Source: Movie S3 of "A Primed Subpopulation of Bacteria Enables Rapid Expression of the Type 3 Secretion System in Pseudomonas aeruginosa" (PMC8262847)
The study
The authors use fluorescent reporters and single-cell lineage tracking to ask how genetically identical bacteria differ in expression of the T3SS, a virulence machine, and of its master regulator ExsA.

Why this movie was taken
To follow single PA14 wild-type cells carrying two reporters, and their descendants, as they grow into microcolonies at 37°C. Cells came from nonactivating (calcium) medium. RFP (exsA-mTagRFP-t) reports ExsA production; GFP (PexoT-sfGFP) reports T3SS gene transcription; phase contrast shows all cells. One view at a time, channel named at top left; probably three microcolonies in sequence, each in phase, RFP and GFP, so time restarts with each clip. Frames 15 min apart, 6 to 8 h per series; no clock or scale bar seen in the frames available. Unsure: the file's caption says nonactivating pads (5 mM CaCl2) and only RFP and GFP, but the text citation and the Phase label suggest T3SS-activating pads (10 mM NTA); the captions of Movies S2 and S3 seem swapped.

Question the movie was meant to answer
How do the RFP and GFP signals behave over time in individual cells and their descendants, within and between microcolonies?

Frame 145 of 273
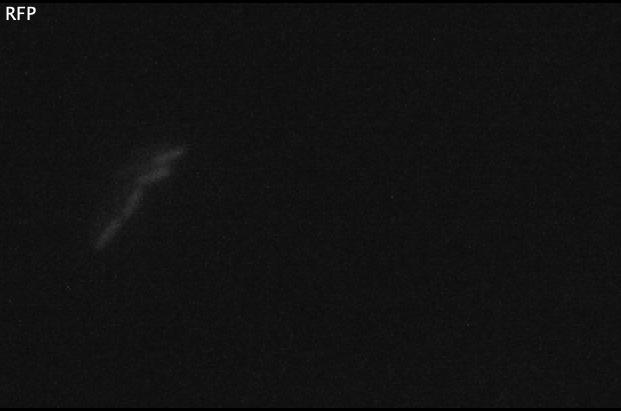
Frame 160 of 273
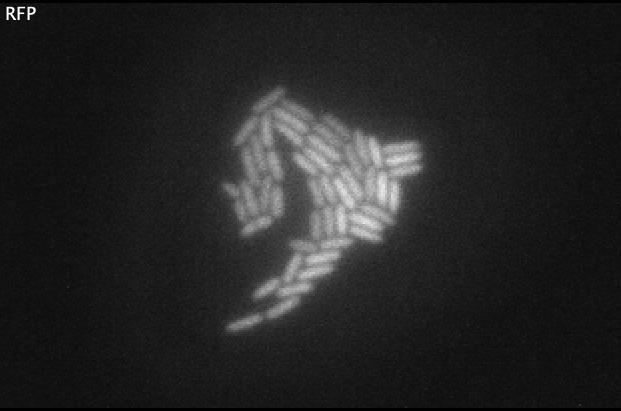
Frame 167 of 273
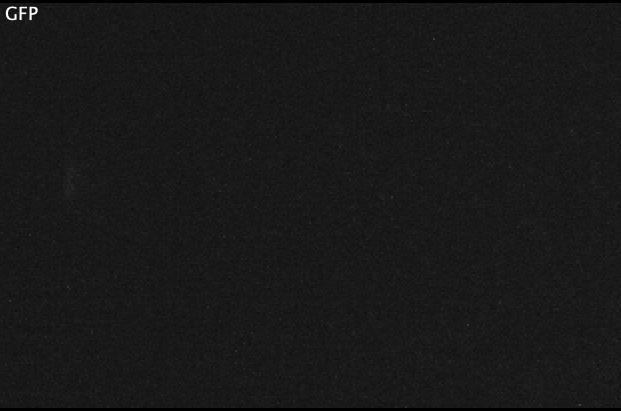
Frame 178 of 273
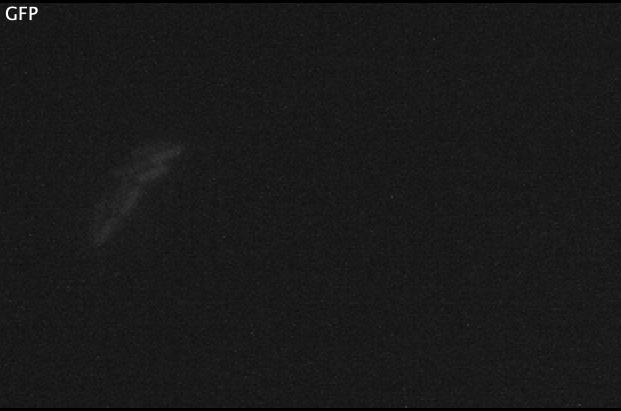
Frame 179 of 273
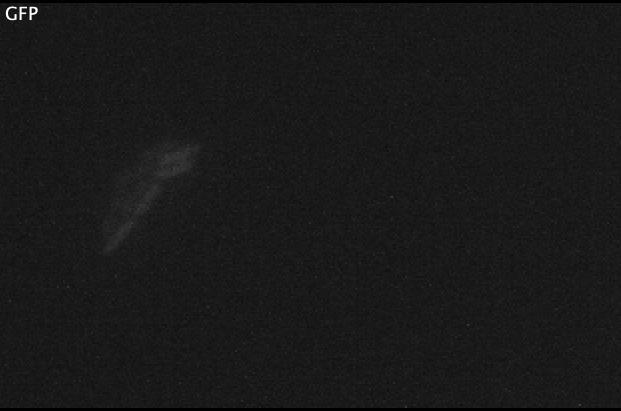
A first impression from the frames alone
A whole sublineage stays near off inside an otherwise T3SS-on clonal microcolony. Seen: about a quarter of the colony is dark or only hazy in both the exsA and PexoT series, while phase contrast shows the same area packed with intact rods. The area keeps roughly the same share of the colony for hours, and its border with bright kin is sharp. Known: ExsA activates its own operon, which can give two stable states. Inference: one of about four granddaughters fell below the level that engages the loop and passed the off state on for several generations. Because on and off cells touch, diffusible signals and bulk calcium are unlikely causes. This is the clearest case in the movie of a heritable split arising after the founder.

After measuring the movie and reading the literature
One of four granddaughter bacterial families stays off
In one colony grown from a single bacterium, three of the first four granddaughters' families switched on their virulence machine (two early, one about an hour later) while the fourth family stayed off, a mixed-family behaviour the source paper already describes.

What could not be tested comes first: there is one such colony in this movie, no focus stack, no mutant, and automatic tracking ends at index 28 of 32.

The second family begins as one rod, with two cells by index 2-3 and four by index 7. Its phase, RFP and GFP clips have 33 frames each and pair by index, so I followed branches in phase alone and read fluorescence afterwards.

The observation holds. The dark wedge is the lower-left granddaughter's clade. At half of the colony's bright RFP level, 0 of 11 of its segments are lit at index 20 and 0 of 37 at index 28. At a looser 35% cut, 6 of 37 pass at index 28; where I measured distance (index 17 and 20), the brighter dark-clade segments mostly lay close to lit kin, so glare is likely but a few partial switchers are not excluded. The wedge is sharp in phase and shows no lit cell at index 20-32 by eye. It holds about a fifth to a quarter of the area. Its GFP excess matches the OFF family; its RFP excess is higher, which glare could explain but which I could not prove.

There are three tempos. Both right granddaughters rise from about index 8; they were already slightly above both left cells at index 7. The upper-left clade, sister to the dark one, stays dim and rises about an hour later. The lower-left one does not rise clearly. I saw no fall: the dark clade's RFP was flat, and its sister was lower at index 8-9 yet switched on. So 'fell below the threshold' is not supported. A heritable OFF state and an OFF default that had simply not fired by the end predict the same pictures; I prefer the second because the sister clade did switch. Slow RFP maturation (about 87 min) means that expression diverged before the visible split; that is inference.

In Movie S1's mixed colony both cells of one first-division branch lead the other two, though a few dim-branch cells light later. Movie S2 shows RFP-bright beside RFP-dim cells, without GFP.

The paper already reports the phenomenon: it defines mixed colonies, plots their traces (Fig 2F) and states that a daughter and her progeny may become ON after one or more divisions while others stay OFF. What remains is this colony's tree. Whether first-daughter branches fire as blocks (2 of 2 mixed colonies, author-selected) is open; sister-fate statistics on the authors' 19 tracked mixed colonies could test it.

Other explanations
1. LL fell below a loop threshold and passed on a stable OFF state: about 12%. For: 0 of 37 at the 50% cut while the sister clade was 31 of 35. Against: no fall measured; sister UL was lower than LL at k=8-9 yet switched on. Needs mutants or long tracking; cannot be run here.
2. Local environment (edge, calcium, contact): about 4%. Against: LR touches LL and is bright; borders follow clades to k=28 within error. One colony cannot exclude a gradient.
3. Dark cells from more than one branch: about 3%. Against: tracking to k=28. Not tested at k=29-32; UR/UL assignments drifted, but that border is between two lit clades.
4. Out of focus or illumination: about 1%. Sharp phase, bright neighbours, weak GFP fills the wedge. No focus stack exists to test it.
5. Mutation in the exsA pathway in LL: <2%, not testable from images. Dead cells rejected: they keep dividing.

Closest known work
Nearest: PMC8262847 (source, opened): same phenomenon, mixed colonies with ON state passed to progeny. Left over: only the tree of this one colony and which branch stayed OFF. PMC13251382 (opened at passages): same reporters, priming, bimodality; passages read use flow cytometry, no sister fates. PMC12357884 (opened at passages): T3SS bistable, around 30% positive, fraction not set by c-di-GMP; no lineages in passages read. PMC5295817 (opened at passages): EPEC virulence memory inherited for tens of generations; same kind, different genes and conditions. PMC3861689 (opened at passages): PA14 daughters differ in c-di-GMP after division; a possible cause of sister differences, T3SS not shown. PMC2796861 and PMC10359894: search openings only.

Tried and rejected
First threshold segmentation merged cells and caught frame borders. My earlier view that the four cells could not be told apart at k=7 was wrong for right against left; it holds for UL against LL. GFP-only dark share rose from 0 to 0.22 (25% cut), so GFP does not support a constant share; early GFP contrast is low. Growth: dark area 2.5 doublings against 2.1 for the rest in the last 3 h; compatible with the paper's growth cost, but glare shifts the border and the share was flat before, so not claimed. At k=3-6 founder-daughter RFP is close to noise and segments were fragments; no prediction of fate made. One tracking run returned no output and was rerun.

